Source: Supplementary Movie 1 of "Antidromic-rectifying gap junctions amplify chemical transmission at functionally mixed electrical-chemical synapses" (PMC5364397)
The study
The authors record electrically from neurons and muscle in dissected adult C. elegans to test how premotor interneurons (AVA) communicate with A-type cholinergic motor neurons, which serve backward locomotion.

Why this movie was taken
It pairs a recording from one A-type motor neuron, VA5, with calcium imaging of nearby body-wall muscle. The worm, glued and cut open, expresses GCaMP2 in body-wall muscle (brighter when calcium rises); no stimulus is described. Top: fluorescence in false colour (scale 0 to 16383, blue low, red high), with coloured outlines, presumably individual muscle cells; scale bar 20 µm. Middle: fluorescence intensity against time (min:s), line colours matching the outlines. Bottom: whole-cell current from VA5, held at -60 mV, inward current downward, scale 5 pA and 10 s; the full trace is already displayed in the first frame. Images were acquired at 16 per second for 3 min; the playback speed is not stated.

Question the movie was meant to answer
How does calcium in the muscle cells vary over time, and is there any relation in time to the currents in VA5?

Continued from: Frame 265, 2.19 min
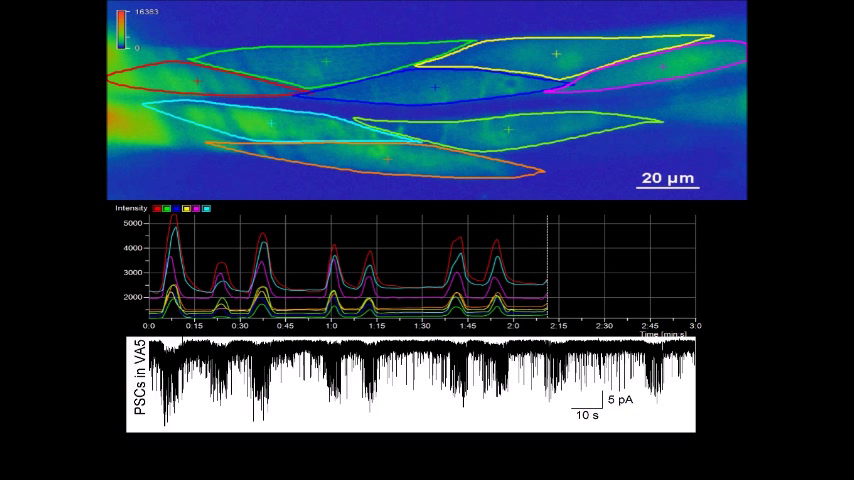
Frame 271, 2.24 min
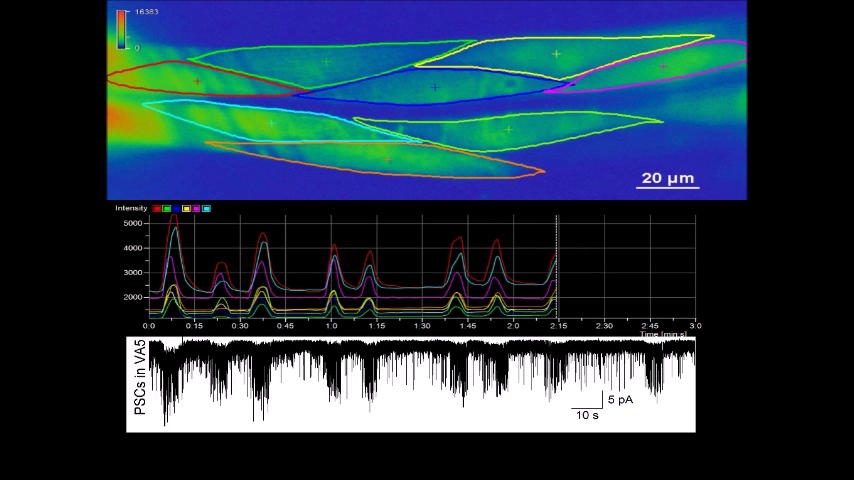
The muscle commits to an eighth group calcium transient during VA5's eighth burst of input, so the slight tilt in the last note was a real onset. GCaMP2 signal climbs in every plotted cell over about 3 s. By about 134 s on the plot's clock the brightest cell is near 3,700, its neighbour near 3,500 and the dimmer-end cell near 2,700, and the weaker middle cells have risen with them. VA5's burst spans roughly 131–137 s, so this rise falls within it with no clear muscle lead, as in the seventh episode.

The neighbour follows the brightest cell more closely than it did in most earlier transients, so the balance of drive between cells probably varies from one burst to the next. The raised resting level at that end has not prevented a strong response, and shared premotor drive remains the best explanation. No crest is clear yet, so the response's final size and its clearance remain to be seen.

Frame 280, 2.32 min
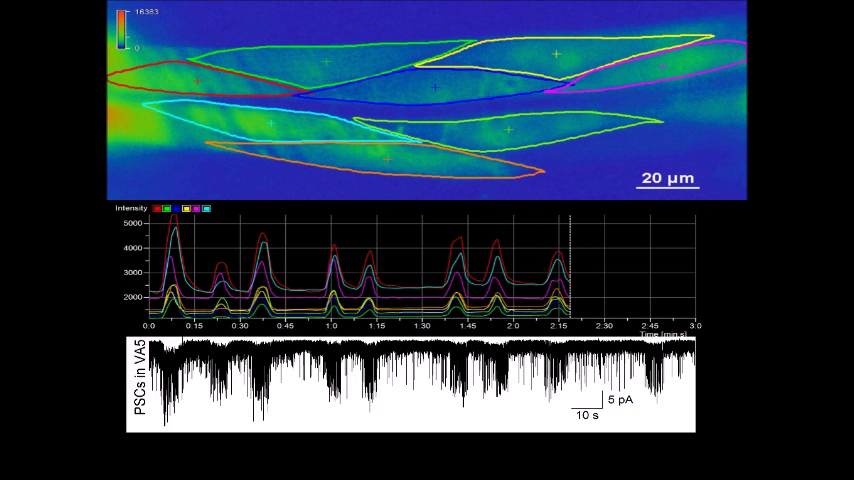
The muscle finishes its eighth group calcium transient and clears much of it as VA5's eighth burst ends, making eight matches in eight bursts. GCaMP2 signal crests near 135 s on the plot's clock, at about 3,850 in the brightest cell and 3,550 in its neighbour, and all traces are falling by about 137 s, when VA5's dense events stop. Excitation has probably ceased, letting calcium removal outpace entry.

The dimmer-end cell instead holds a flat crest near 2,700 for about 3 s and then drops quickly to about 2,000, so its motor drive was probably sustained. The faint double crest in its plotted curve is not evidence of two rounds of drive, because the images themselves hold one steady level and the curve is smoothed between points about 1.5 s apart.

The brightest cell's rise is smaller than its seventh despite a longer rest, so short recovery is not the limit. The cell along the outer edge of the other row, however, appears to peak higher than in its last two transients. That argues against uniform synaptic rundown and favours drive redistributed among cells from burst to burst.

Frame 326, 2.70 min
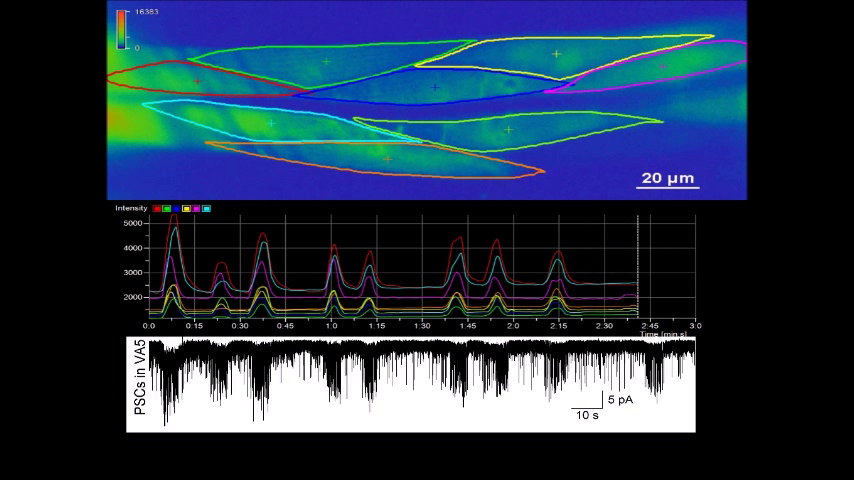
The muscle clears its eighth calcium load and rests for about 15 s, then shows a faint signal rise before VA5's next burst. The two brighter-end cells settle together near 2,500–2,600 and stay almost flat. Their raised resting level has stopped climbing, so signal drift is probably not continuous. VA5 keeps receiving scattered inward events during this rest, again without a full transient.

From about 156–157 s on the plot's clock, the dimmer-end cell rises from about 2,000 to 2,100, holds for about 4 s and begins to fall. Some weaker cells rise slightly too, while the brighter-end pair barely changes. At nearly the same time the tissue just past the brightest cell dims by about a tenth. VA5's ninth burst begins only near 163–164 s and its input is sparse here.

Opposite changes at the two ends, with a step and a plateau rather than a rise and decay, suggest a slight tilt or focus shift of the tissue, although the outlined cells do not visibly slide. Weak, local motor drive that misses VA5, or spontaneous muscle activity, remains possible. The pairing therefore still holds for every large group transient, and this event is weak evidence for muscle calcium that is independent of VA5's bursts.

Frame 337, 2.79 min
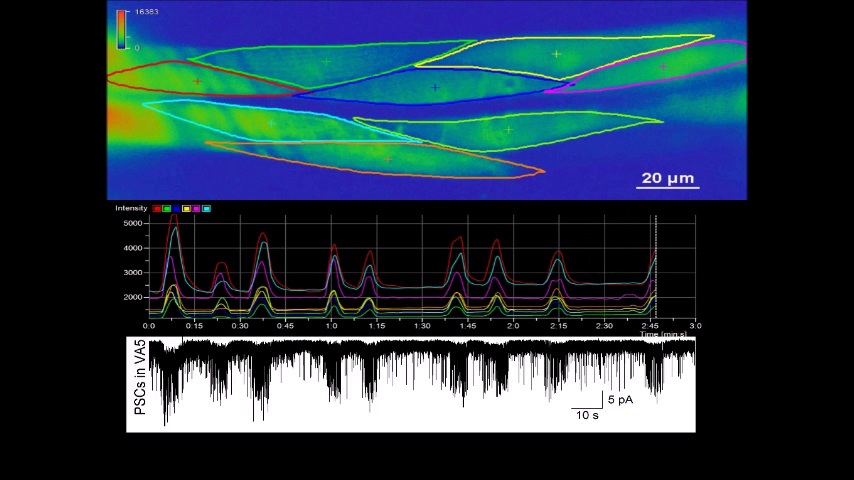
The muscle launches its ninth group calcium transient as VA5 enters its ninth and last burst of input, so every burst in the record now has a muscle partner. GCaMP2 signal leaves rest near 163 s on the plot's clock and climbs in all plotted cells. By about 167 s the brightest cell is near 3,900 and its neighbour near 3,600, still rising. VA5's burst spans roughly 164–169 s, so the onsets agree within about a second, as shared premotor drive predicts.

The dimmer-end cell also joins but seems to level off near 2,700 while the brighter-end pair keeps climbing, suggesting again that local motor drive differs in strength or duration.

The faint earlier rise subsided before this steep one began, so it looks like a separate, small event rather than the start of this transient. Weak local excitation remains a reasonable guess, since VA5 showed no matching burst, though slight movement cannot be excluded.

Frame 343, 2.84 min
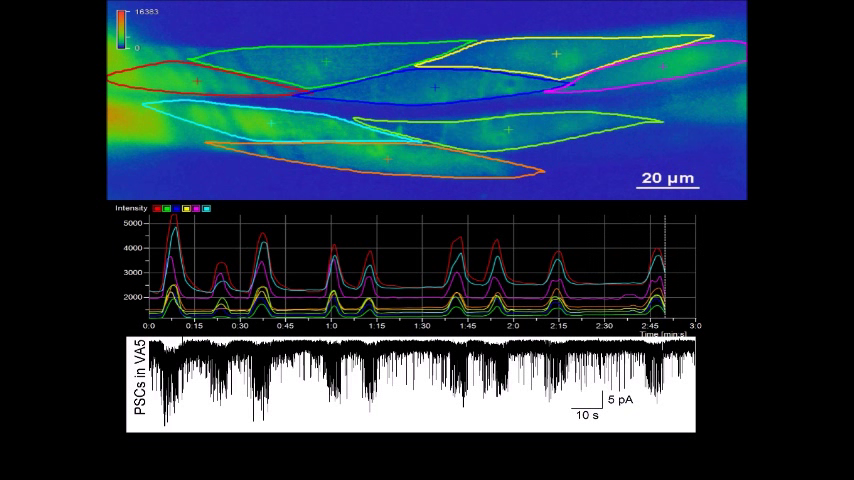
The muscle crests its ninth group calcium transient and begins clearing it as VA5's last burst of input ends, completing nine matches in nine bursts at irregular intervals. GCaMP2 signal peaks near 168 s on the plot's clock, at about 4,000 in the brightest cell and 3,700 in its neighbour, and every outlined cell is dimmer by 170 s. VA5's dense events stop near 169 s, so withdrawal of shared premotor drive probably lets calcium removal outpace entry.

The dimmer-end cell holds its plateau near 2,700 and creeps slightly higher, to about 2,850 on the plotted curve near 168–169 s, then falls steeply. The dip drawn between is finer than the roughly 1.5 s spacing of the displayed images and does not appear in them, so a sustained drive that strengthens a little late is the simpler reading. Because its highest point comes last this time, the order of peaks again varies, arguing against a fixed wave among the outlined cells.

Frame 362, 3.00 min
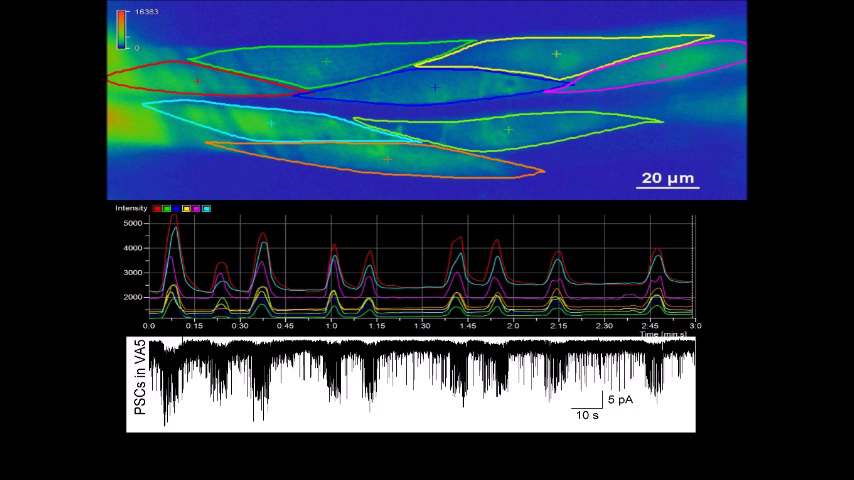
The muscle clears its ninth calcium load and ends the record at rest, as VA5's input falls back to scattered events. On the plot's clock, the dimmer-end cell returns to about 2,000 within a few seconds of its peak. The two brighter-end cells settle near 2,550–2,650, about the same raised level reached after the seventh and eighth transients, and the weaker cells also rest slightly above where they began. Only the dimmer-end cell has not risen. A widespread rise in resting calcium, a lasting change in reporter signal, or a slow shift of the tissue could explain this.

Over 3 min, every VA5 burst had one muscle transient, though the second recruited only some cells, and the long gaps had none apart from the doubtful faint rise near 157 s. This timing supports drive, probably from AVA, shared by VA5 and the motor neurons exciting this muscle. A-type neurons can also oscillate by themselves when premotor interneurons are removed (PMC5780044), so bursts arising among coupled motor neurons remain possible. The movie is a correlation: it neither identifies AVA as the source nor separates chemical from electrical synaptic input, which requires recordings with each disrupted.

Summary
In this circuit, premotor interneurons such as AVA excite A-type motor neurons, whose acetylcholine depolarises body-wall muscle. Calcium then enters through voltage-gated channels (known from other work), and GCaMP2 reports it. VA5 received nine irregular bursts of inward current in 3 min, and the muscle fired nine calcium transients, cresting near 8, 24, 37, 61, 73, 102, 115, 135 and 168 s on the plot's clock. Each rose over a few seconds and fell as the burst ended or slightly before, as calcium removal outpaced entry. The first and third also visibly contracted the muscle, sliding a brighter-end cell by about 3 and 2 µm, with the greatest shift just after the calcium crest; later shifts were smaller. Between bursts, VA5 still received scattered events while the muscle rested, including pauses of roughly 20 s before 58 and 96 s. Cells rose nearly together but unequally: the first transient was largest, two outer-row cells stayed almost silent in the second, and the brighter-end cells usually responded most and recovered slowest. Clamping VA5 at -60 mV probably restrained its own output, so drive shared with other motor neurons best explains the pairing.

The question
Muscle calcium varies as brief transients separated by rest, and each coincides with a VA5 current burst. The movie answers clearly on timing: 0.67 min shows three matches, 1.65 min a long quiet gap ending in a sixth onset, 2.24 min the eighth rise, and 3.00 min all nine. VA5's bursts begin with the rise in the outlined cells or up to about 2 s before it, and no clear muscle lead appears. Image steps of about 1.5 s, GCaMP2 kinetics and alignment limit finer ordering. Size is only loosely related: the weak second burst accompanies a small, partial response, but later bursts predict individual cells poorly. On cause the answer is partial, because AVA's role and the type of synapse were not tested, and A-type neurons can oscillate without premotor interneurons (PMC5780044).

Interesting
First, muscle just past the brighter end, in one row, brightened about one image before most outlined cells in nearly every transient; only in the weak second was this marginal. Recruitment may begin there. In crawling worms the posterior VA11 precedes VA10 (PMC5780044), so that end might be posterior, but the orientation is not given. I am fairly confident of the order, less of its cause; wider, faster imaging of muscle and several motor neurons would test it.

Second, resting signal in the two brighter-end cells rose from about 2,250 to 2,550–2,600 by the seventh transient, then largely held. Weaker cells rose less, while the dimmer-end cell stayed near 2,000. This could be higher resting calcium, a reporter change, or the slow tissue shift of about 1 µm seen at the brighter end. The rise is clear, its cause uncertain; a calcium-insensitive reference fluorophore would help.

Third, relative responses changed between bursts: two outer-row cells dropped out of the second, and one of them gave a larger response in the eighth than in the two before. Motor neurons may be recruited in different combinations, with muscle gap junctions, which do couple these cells (PMC3793928), only partly evening out the result. Imaging several motor neurons alongside muscle and comparing gap-junction mutants would test this. The faint rise near 157 s without a VA5 burst is weaker evidence, since tissue at the other end dimmed at about the same time.

